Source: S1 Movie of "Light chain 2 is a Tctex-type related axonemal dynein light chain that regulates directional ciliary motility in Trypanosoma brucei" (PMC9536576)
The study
The authors identify a Tctex-type dynein light chain (TbLC2) in procyclic-form T. brucei, a parasite with a single cilium attached along its cell body. They knock it down by RNAi, alone or together with the cilium attachment protein FLAM3, and measure growth, swimming and ciliary beating.

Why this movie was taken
Ciliary beat frequency was measured on single cells held by a low-power infrared laser trap (single-beam optical tweezer). This movie shows a control cell in the trap: an uninduced cell (RNAi not switched on), held 70–100 µm above the surface of the motility chamber, the height used for the frequency measurements. Single panel, wide-field transmitted light, 60x objective, no fluorescent marker. The trap itself is not marked. The paper does not say what the blurred objects elsewhere in the field are. Recorded and played at 45 frames per second; 180 frames, printed clock 0.000 to 3.938 s. Scale bar 10 µm.

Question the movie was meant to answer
How do the cell body and cilium of a trapped cell move when it is held far from the chamber surface?

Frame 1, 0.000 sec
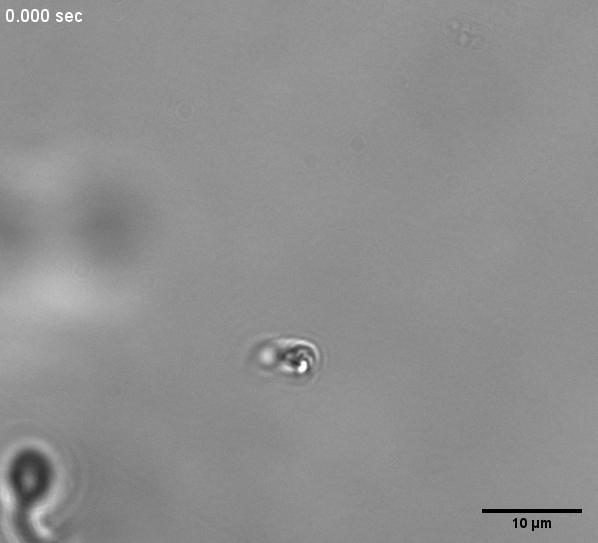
A procyclic *Trypanosoma brucei* cell swims with one cilium, which leaves the flagellar pocket near the posterior end and runs forward attached along the body. Inside, axonemal dyneins use ATP to slide neighbouring doublet microtubules, and structural constraints turn that sliding into bends. In this species, forward swimming is known to come mainly from waves that start at the ciliary tip and travel toward the base. Because the cilium is attached, each wave also bends and rotates the body. TbLC2 is a light chain of these motors. RNAi is off here, so this cell should show the normal beat against which knockdown is compared. The trap holds the cell so that beating can be timed, and the height reduces drag from the chamber surface.

The compact, sharply focused object near mid-field is probably the trapped cell. It spans only about 6–7 µm, whereas procyclic cells are typically around 20 µm long, so the cell is probably tilted toward the optical axis and seen nearly end-on, as elongated objects often align in a single-beam trap. Its refractile, curled interior may include cilium and folded body, but I cannot separate them. The defocused, tailed object in the corner could be another trypanosome at a different depth. One frame cannot show whether either is beating.

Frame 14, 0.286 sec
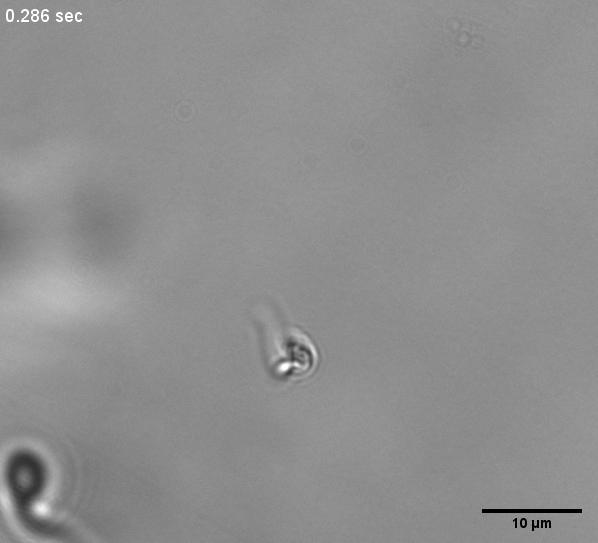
The trapped cell is actively beating and runs through nearly two similar beats. Its main body stays within about a micrometre of one place, while the part projecting from it bends in a repeating order. A refractile bend beside the body moves in and swings around it by 0.110–0.132 s, as a blurred end beyond it comes into view. That end becomes a new lobe by 0.220–0.242 s, and the inward swing repeats, leaving a bend about 2 µm from the body's centre and a thin process about 6 µm long at 0.286 s. This process is probably the narrow anterior end with its attached cilium, passing through focus as dynein-driven bends travel along it. Matching stages are about 0.15–0.18 s apart, but two passes do not establish a steady frequency.

The second lobe starts about 20° farther back around the body, against the direction of the swing. The cell may therefore also be rotating, as expected when the cilium is attached along the body. The trap opposes net swimming, so the motor work appears as shape change.

The body at times appears as a round, ring-like profile, which supports the near end-on reading. The tail of the neighbouring object also changes its curve, making it more likely a live trypanosome.

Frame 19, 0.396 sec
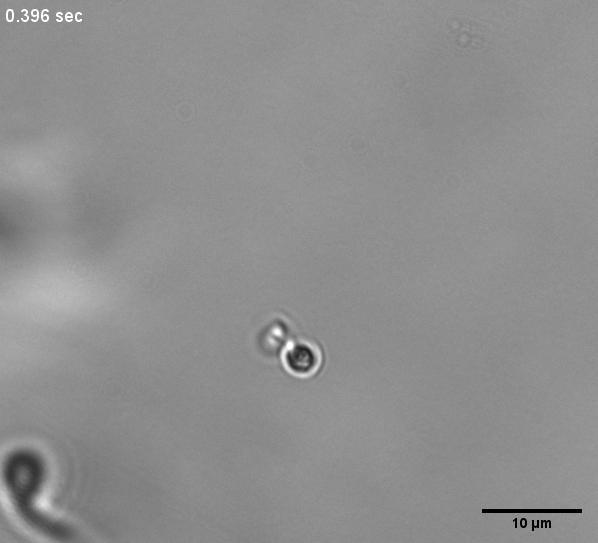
The trapped cell hands over from one bend to the next, so the inward movement seen by 0.286 s continues rather than the whole projection being drawn back. The old bend, about 2 µm from the body's centre at 0.286 s, merges with the body by 0.330 s. Meanwhile the thin end beyond it thickens and curls. By 0.374 s this end carries a new refractile bend about 4 µm out, which lies at just over 3 µm by 0.396 s with a defocused part folded beside it.

The body changes from an uneven, drawn-out profile while it carries the old bend to a sharp, round one by 0.396 s, as expected if its long axis returns closer to the line of sight once the bend has passed. If the process is the anterior end, a bend forming distally as the previous one reaches the body fits dynein-driven waves travelling from tip to base, though tilting of the end through focus also changes how long it looks.

This stage follows its 0.242 s counterpart after 0.154 s, again slightly farther back around the body, so slow turning probably accompanies the beat. The change is smooth from frame to frame, with no sign of faster beats between. The body barely shifts, so the trap is still holding. The neighbour keeps its looped body while its tail flexes modestly.

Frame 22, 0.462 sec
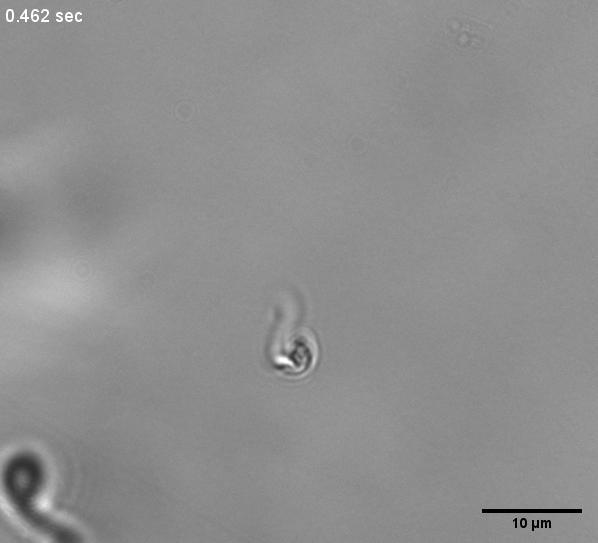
The trapped cell carries its bend in toward the body while the thin end beyond the bend comes into view. The bright, refractile lobe moves from about 3.3 µm to 2 µm from the body's centre and swings roughly 50–60° around it in 0.066 s. A blurred process appears beyond it at 0.418 s, and by 0.462 s it is a gently wavy extension about 7 µm long. The lobe was therefore probably a bend seen nearly end-on, with the end beyond it out of focus.

If the process is the anterior end, a bend moving toward the body while the end straightens behind it fits a tip-to-base wave, though turning of the whole cell could shift the lobe similarly. The body changes from a round to a curled, uneven profile as the bend reaches it, as expected when the attached cilium deforms the body. Its centre barely moves, so the trap still holds. The neighbour's tail flexes only slightly.

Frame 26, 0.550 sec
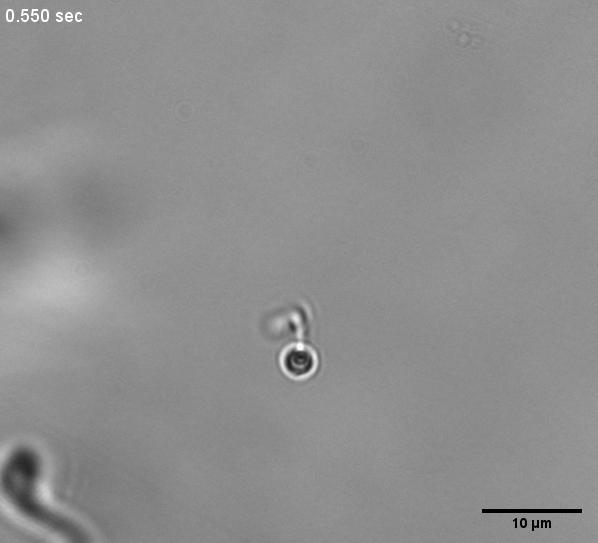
The trapped cell appears to finish one bend and start another. By 0.484 s the bright bend that was moving inward has merged with the body. The projecting end, gently wavy at 0.462 s, begins to hook near its far end. By 0.528 s it has a sharp bend about 4.5 µm from the body's centre, with the part beyond it, about 3 µm long, turned sideways. If this is the anterior end, a new bend forming distally as the earlier one reaches the body supports dynein-driven waves running tip to base. However, the new bend mostly sharpens in place, so its own travel is not yet shown, and tilting could still contribute.

From 0.506 s the body returns to the round profile seen at 0.396 s, probably as the passing bend releases it. This recurrence, about 0.15 s later, hints at a cycle but gives no reliable frequency. The trap still holds the body, while the neighbour's loop narrows, further evidence that it is alive.

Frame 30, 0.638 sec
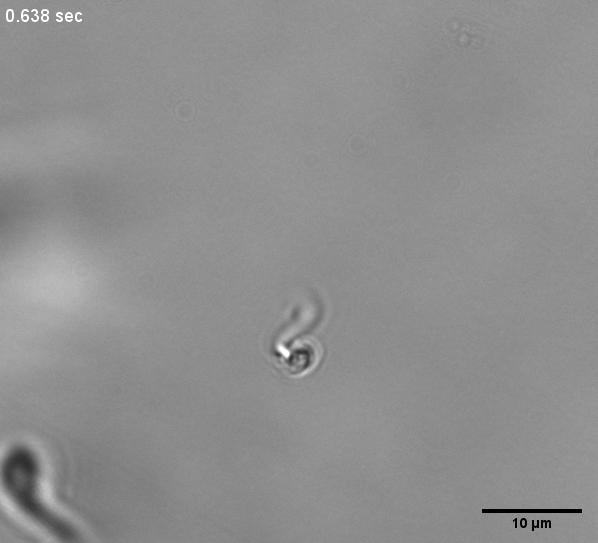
The trapped cell carries the new bend inward, supplying the travel that was missing when it first sharpened. In 0.088 s the bend moves from about 4.7 µm to 2 µm from the body's centre and swings about 60° around it. The end beyond it comes into view at 0.594 s and unfolds into a wavy process about 6 µm long. If this is the anterior end, the sequence strengthens the case for a tip-to-base wave, with dynein-driven sliding switching on progressively nearer the ciliary base. The body again changes from round to curled as the bend arrives, consistent with bending force passing through the cilium's attachment.

The cell nearly repeats its 0.462 s shape after about 0.18 s, through similar intermediate steps. This suggests a visible cycle near 5–6 Hz, but two passes do not establish a beat frequency, and whole-cell rotation may contribute. The body remains held, while the neighbour flexes only slightly.

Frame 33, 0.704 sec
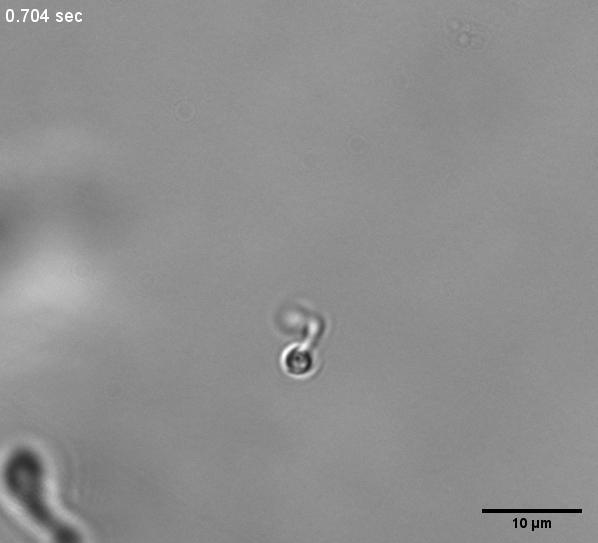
The trapped cell completes another handover: one bend reaches the body as a fresh one forms farther out. The inward-moving bend merges with the body by 0.660 s, and the body regains its round profile by 0.682 s, again probably as the bend's force on it relaxes. Meanwhile the projecting end hooks, and this bend sharpens while moving from about 5 to 4 µm from the body's centre by 0.704 s, leaving a defocused end folded sideways. Unlike the previous new bend, this one advances as it tightens, supporting tip-to-base travel if the process is the anterior end.

The merging, the round body and the hook each recur about 0.18 s after their last appearance, strengthening the 5–6 Hz cycle. About eight frames of smooth change per cycle make unseen faster beats unlikely. Rotation locked to the beat remains possible.

The trap still holds the body, and the neighbour's tail acquires a new kink.

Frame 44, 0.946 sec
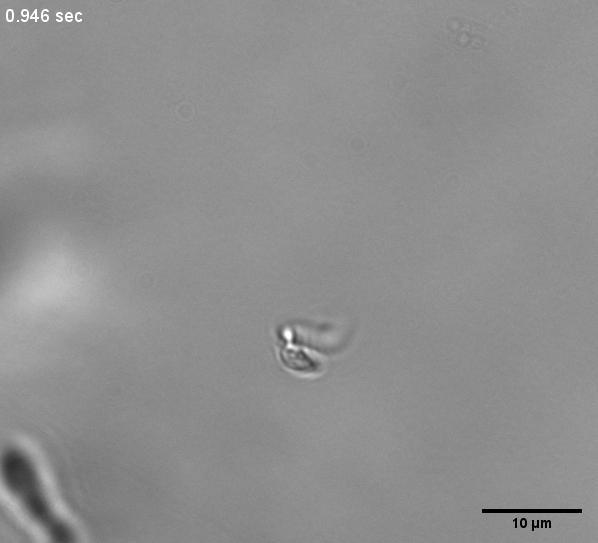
The trapped cell runs through another beat and most of the next, so its rhythm is sustained. The bend formed by 0.704 s moves from about 4 to 2 µm from the body's centre by 0.792 s, where the end beyond it unfolds. A new hook forms by 0.836 s and sharpens by 0.858 s, then this bend covers a similar distance inward by 0.946 s. Recurring shapes since 0.462 s are about 0.16 s apart, so I refine the visible cycle to about 6 Hz.

Both bends swing roughly 75° around the body in the same direction, yet each new hook forms back near the starting side, and in fact about 20° behind the last one. Turning with the swing cannot explain that. It favours a three-dimensional dynein-driven wave that sweeps one way while the whole pattern turns slowly the other way, as if the cell rolled against its own wave. The body is round as the hook sharpens and elongated at 0.946 s, as expected if the wave bends or tilts it through the attached cilium. Tip-to-base direction still assumes the process is anterior.

The neighbour's loop closes more slowly.

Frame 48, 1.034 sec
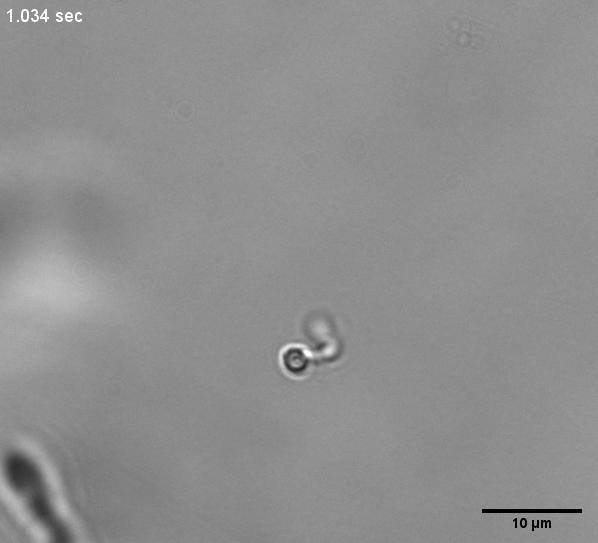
The trapped cell starts its next beat before the last bend has left the cilium, so two bends briefly coexist. At 0.968 s the old bend lies about 1 µm from the body's centre while the far end of the process is already turning up about 4.5–5 µm away. By 0.990 s the old bend has merged with the body. The new one tightens almost in place, then moves in to about 4 µm by 1.034 s with the end beyond it folded over. Rigid rotation should not move one bend inward while another sharpens elsewhere, so this favours dynein activity propagating along the axoneme, tip to base if the process is anterior.

The body goes from elongated to round within about one frame of the merger. The passing bend probably releases it, and the trap's tendency to align long objects with its axis may help pull it upright. The hook returns about 0.17 s after its 0.858 s counterpart, consistent with roughly 6 Hz. The neighbour changes little.

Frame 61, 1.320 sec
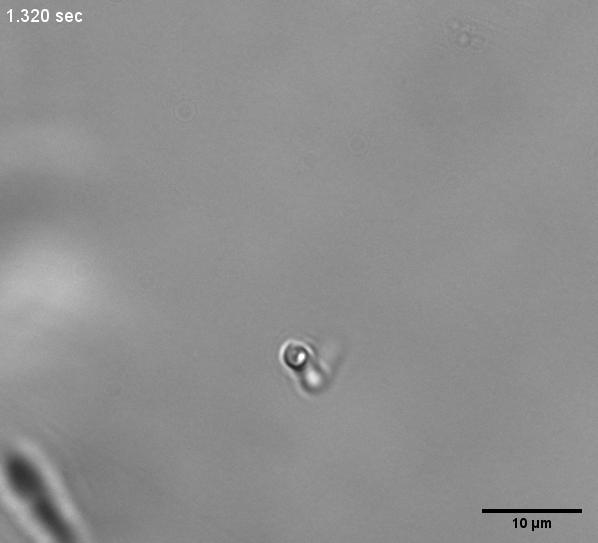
The trapped cell keeps beating while its whole beat pattern turns steadily backward. In the first beat, the bend moves from about 4 to 3 µm from the body's centre by 1.078 s and joins the body by 1.122 s as the end beyond it unfolds. The round body and hooked end return at 1.188 s, and the next bend is under 3 µm away by 1.276 s. By 1.298–1.320 s a bright spot on the body and an extended process resemble the 1.122 s stage. The hooks recur after about 0.15 s and this later stage after nearly 0.2 s, compatible with roughly 6 Hz.

Both bends swing the same way around the body, but the second hook starts about 25–30° farther back, as recent hooks have each done, and the process near 1.3 s points roughly 35–50° away from its 1.122 s counterpart. Averaged over whole beats, the projection turns by about 50° here. The cell is therefore probably rolling while dynein-driven waves continue, since the trap resists displacement more than turning. Changes in bend shape could also contribute. The body stays held, and the neighbour flexes only modestly.

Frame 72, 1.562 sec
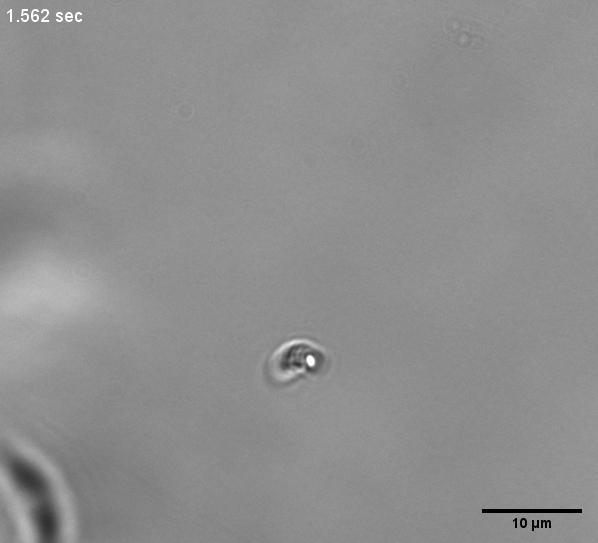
The trapped cell keeps beating, but its projection stays shorter and its beat pattern turns faster. A bend about 2.5–3 µm from the body's centre at 1.320 s moves to about 2 µm by 1.364 s, then swings around the body by 1.386 s. At 1.408 s the body is curled, with this old bend on one side and the next bend just appearing as a lobe on the other. The old bend merges by 1.430–1.452 s, when the body rounds up.

The new bend then moves from about 2.2 to just over 1 µm from the body's centre by 1.518 s, swinging round it as the body elongates and curls again. Bending thus continues to deform the body through the attached cilium. The two curled stages are about 0.15 s apart, again near 6 Hz.

No long process reappears, so the cell has probably tilted nearer the optical axis; smaller bends are possible. The pattern turns backward by nearly 90° in 0.242 s. Part of that speed may be geometric, because the bearing of a nearly upright projection changes quickly when the cell also rocks. The trap still holds it. The neighbour's nearly straight body steadily bows into an arc, which suggests active bending, slower than the trapped cell's beat.

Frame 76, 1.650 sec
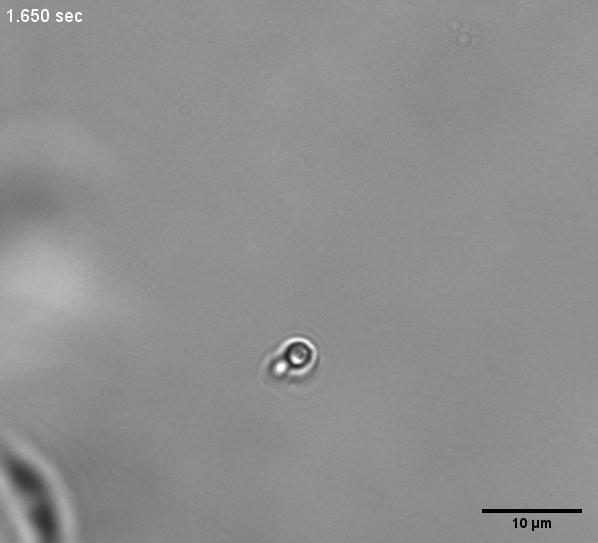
The trapped cell hands over from one beat to the next while staying nearly upright. The old bend, a bright spot about 1.3 µm to one side of the body's centre, merges with the body by 1.606 s. By 1.584 s a defocused lobe, probably the new bend, is already visible on the opposite side. This overlap again favours a dynein-driven wave travelling along the axoneme over rigid rotation. The body rounds up as the old bend passes, probably because its force through the attached cilium relaxes.

The new lobe stays about 2.7 µm out until 1.628 s, then moves to about 2.2 µm by 1.650 s without swinging round the body yet. It also becomes smaller and sharper, so it is probably approaching the focal plane. Much of the wave's travel may therefore be along the line of sight, fitting the tilt suggested at 1.562 s. The round body with its lobe follows its 1.452 s counterpart after about 0.15 s, consistent with roughly 6 Hz, and lies farther back around the body, so the backward turning continues. The trap still holds, and the neighbour changes little.

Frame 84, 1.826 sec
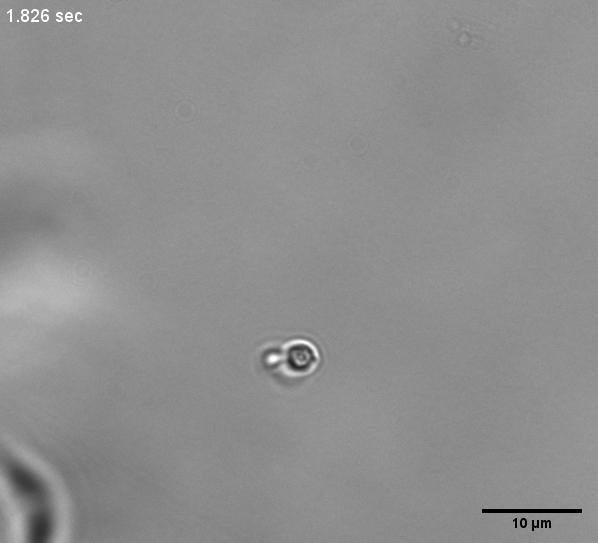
The trapped cell completes one more beat and sets up the next, still held nearly upright. The bend that had only approached focus by 1.650 s now travels inward. It is under 2 µm from the body's centre by 1.672 s and swings around onto the body by 1.716 s, so its sideways sweep was delayed rather than absent.

Before that bend clears, a defocused lobe appears about 3 µm out, on the side where the last bend started. This is probably the next bend in the series. It stays at nearly that distance while sharpening through 1.826 s, again suggesting movement partly along the line of sight.

The body is uneven or elongated while it carries the old bend and round again by 1.804 s, consistent with loading and release through the attached cilium. The present stage follows its 1.650 s counterpart by 0.176 s, so roughly 6 Hz persists. The new bend lies about 25–30° farther back around the body, as in earlier beats. With these steps added up, it now lies where the lobe lay at 0.066 s, and a small point on the body's rim, on the far side from the projection, is also back in its early position. The body and cilium have therefore rolled together through about one full turn in about 1.8 s. The neighbour's arc tightens slightly.

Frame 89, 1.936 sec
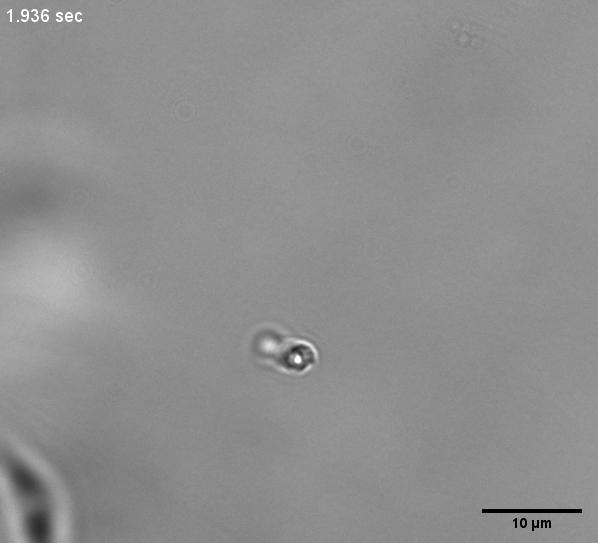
The trapped cell delivers the waiting bend to the body and brings up the next one, so the three-dimensional beat continues. Between 1.826 and 1.870 s the bend moves from about 2.8 to 1.7 µm from the body's centre and swings roughly 50–60° around it, in the same direction as earlier bends. It then creeps inward and lies over the body by 1.936 s. As it arrives, the round profile becomes uneven, again probably because the attached cilium loads the body.

A blurred lobe, faint by 1.870 s, is clear at 1.914 s about 3.6 µm out while the old bend is still about 1 µm from the centre. Their coexistence again favours a wave propagating along the axoneme, tip to base if the projection is anterior. If they are successive bends, their projected separation of nearly 4 µm is only a minimum spacing, because the cell is tilted. The inward swing recurs about 0.16–0.18 s after the last, consistent with roughly 6 Hz, and the pattern keeps stepping backward by 20–30° per beat. The trap still holds the body; the neighbour flexes slightly.

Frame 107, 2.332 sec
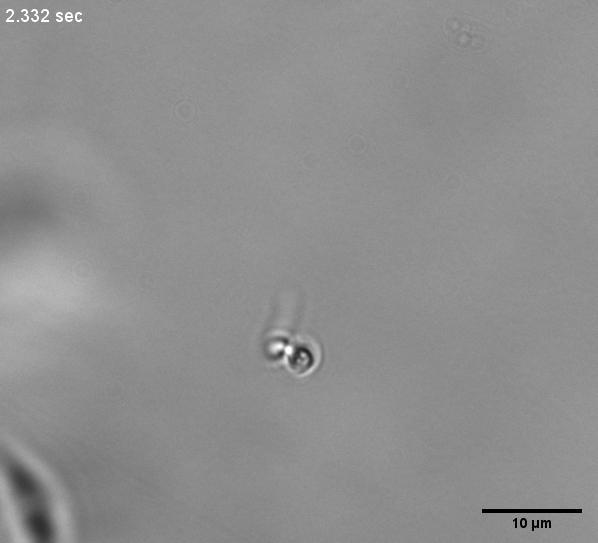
The trapped cell beats through about two and a half cycles and tilts back across the focal plane, so its long projection reappears. The waiting lobe sharpens about 2.4 µm from the body's centre by 2.002 s. It gives way by 2.068 s to a bright spot on an uneven body, with a blurred process reaching about 5 µm beyond. A hook on a round body and then a bend near the body with an extended end recur at 2.134 and 2.200 s, and again by 2.288 and 2.354 s. The process reaches about 6 µm, which supports tilt over the weaker bends I allowed at 1.562 s.

Hooks at 1.980, 2.134 and 2.288 s are each 0.154 s apart, so the beat is regular at about 6.5 Hz here.

The hooks also step back about 20–25° per beat, opposite to the bend's swing, and the process shifts with them. Matching the same stage from beat to beat rules out sampling phase as the main cause, so the cell is probably still counter-rotating against its three-dimensional wave. The trap still holds the body; the neighbour flexes slightly.

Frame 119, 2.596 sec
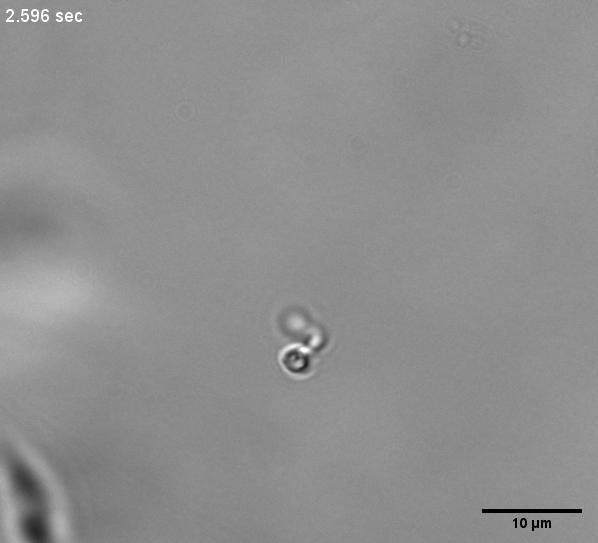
The trapped cell completes another beat and starts the next, turned further within the trap. The end beyond the last bend hooks by 2.376 s. This new bend sharpens about 4.5 µm from the body's centre by 2.420 s and is about 3 µm away by 2.508 s, having swung roughly 60° around the body in the usual direction. The body is round as the bend forms and clearly elongated at 2.508 s, again consistent with the attached cilium loading it. At 2.552 s a bright spot on the body, probably that bend arriving, coexists with the next bend about 4 µm out, as expected for a wave travelling along the axoneme.

The hook at 2.420 s recurs at 2.574 s, 0.154 s later, so the beat stays at 6–6.5 Hz. The later hook lies about 35° farther back around the body, which fits continued counter-rotation and is too large for sampling phase. The new bend is already about 3 µm out at 2.596 s with its end folded over, perhaps because the cell is tilting upright. The neighbour flexes only slightly.

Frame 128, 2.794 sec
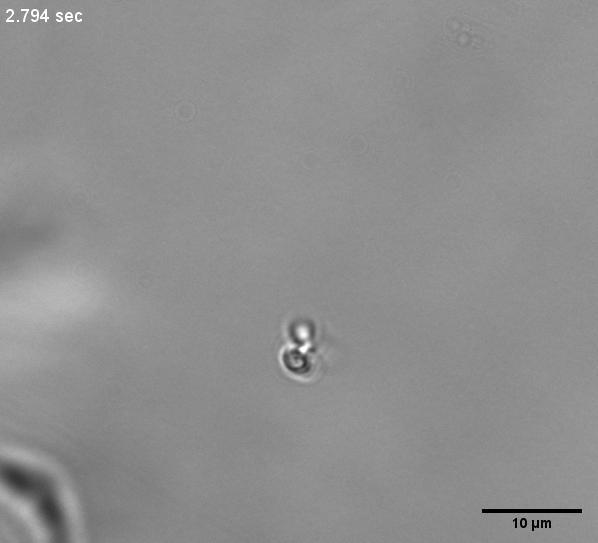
The trapped cell completes another beat while held nearly upright. Its projection reaches only about 3–3.5 µm after 2.596 s, as expected from the tilt I suggested then. The defocused lobe, which I took for the folded end, sharpens and moves from about 3.7 to 1.7 µm from the body's centre by 2.684 s, so it is more likely part of the incoming bend. A new blurred lobe is clear by 2.662 s on the starting side, before the old bend merges. That overlap again fits a dynein-driven wave along the axoneme. The body is round at 2.728 s, after the merger. Matching stages recur after about 0.154 s, near 6 Hz, and lie about 30° farther back around the body, so counter-rotation continues at the pace of earlier beats.

The neighbour bends its gently curved body into a marked knee, mostly between 2.684 and 2.772 s. That is about half the trapped cell's cycle, so its bending is not always slower, as I implied earlier. It is probably active, though rolling could contribute.

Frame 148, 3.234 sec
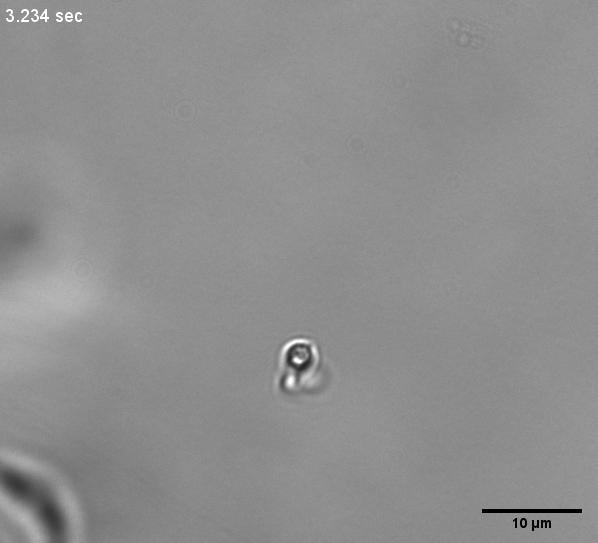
The trapped cell runs through nearly three beats while its whole beat pattern turns around the viewing axis by more than 100°, faster than before. The projection starts on one side of the round body at 2.860 s and lies about 50° around it by 2.948 s, in the usual swing direction. Yet comparable starting lobes at 3.014 and 3.168 s lie progressively farther back, about 90° in total. These stages are 0.154 s apart, so sampling phase explains little of this. The cell probably spins against its three-dimensional, dynein-driven wave to balance torque, with the trap offering little resistance. As at 1.562 s, the fast turning coincides with a short projection, about 2.5–3.5 µm out, so part of the speed may come from viewing a nearly upright cell.

Each bend can be followed inward. By 2.992 s one has swung onto a strongly elongated body while the next lobe appears on the starting side, and the same overlap returns at 3.146 s. The body is rounder by 3.058 s and again by 3.212 s, as expected if the attached cilium loads it and then lets go. At 3.234 s a sharp lobe and a blurred one flank the projecting side, probably one new bend with its end folded over. The neighbour's knee relaxes into a smoother arc.

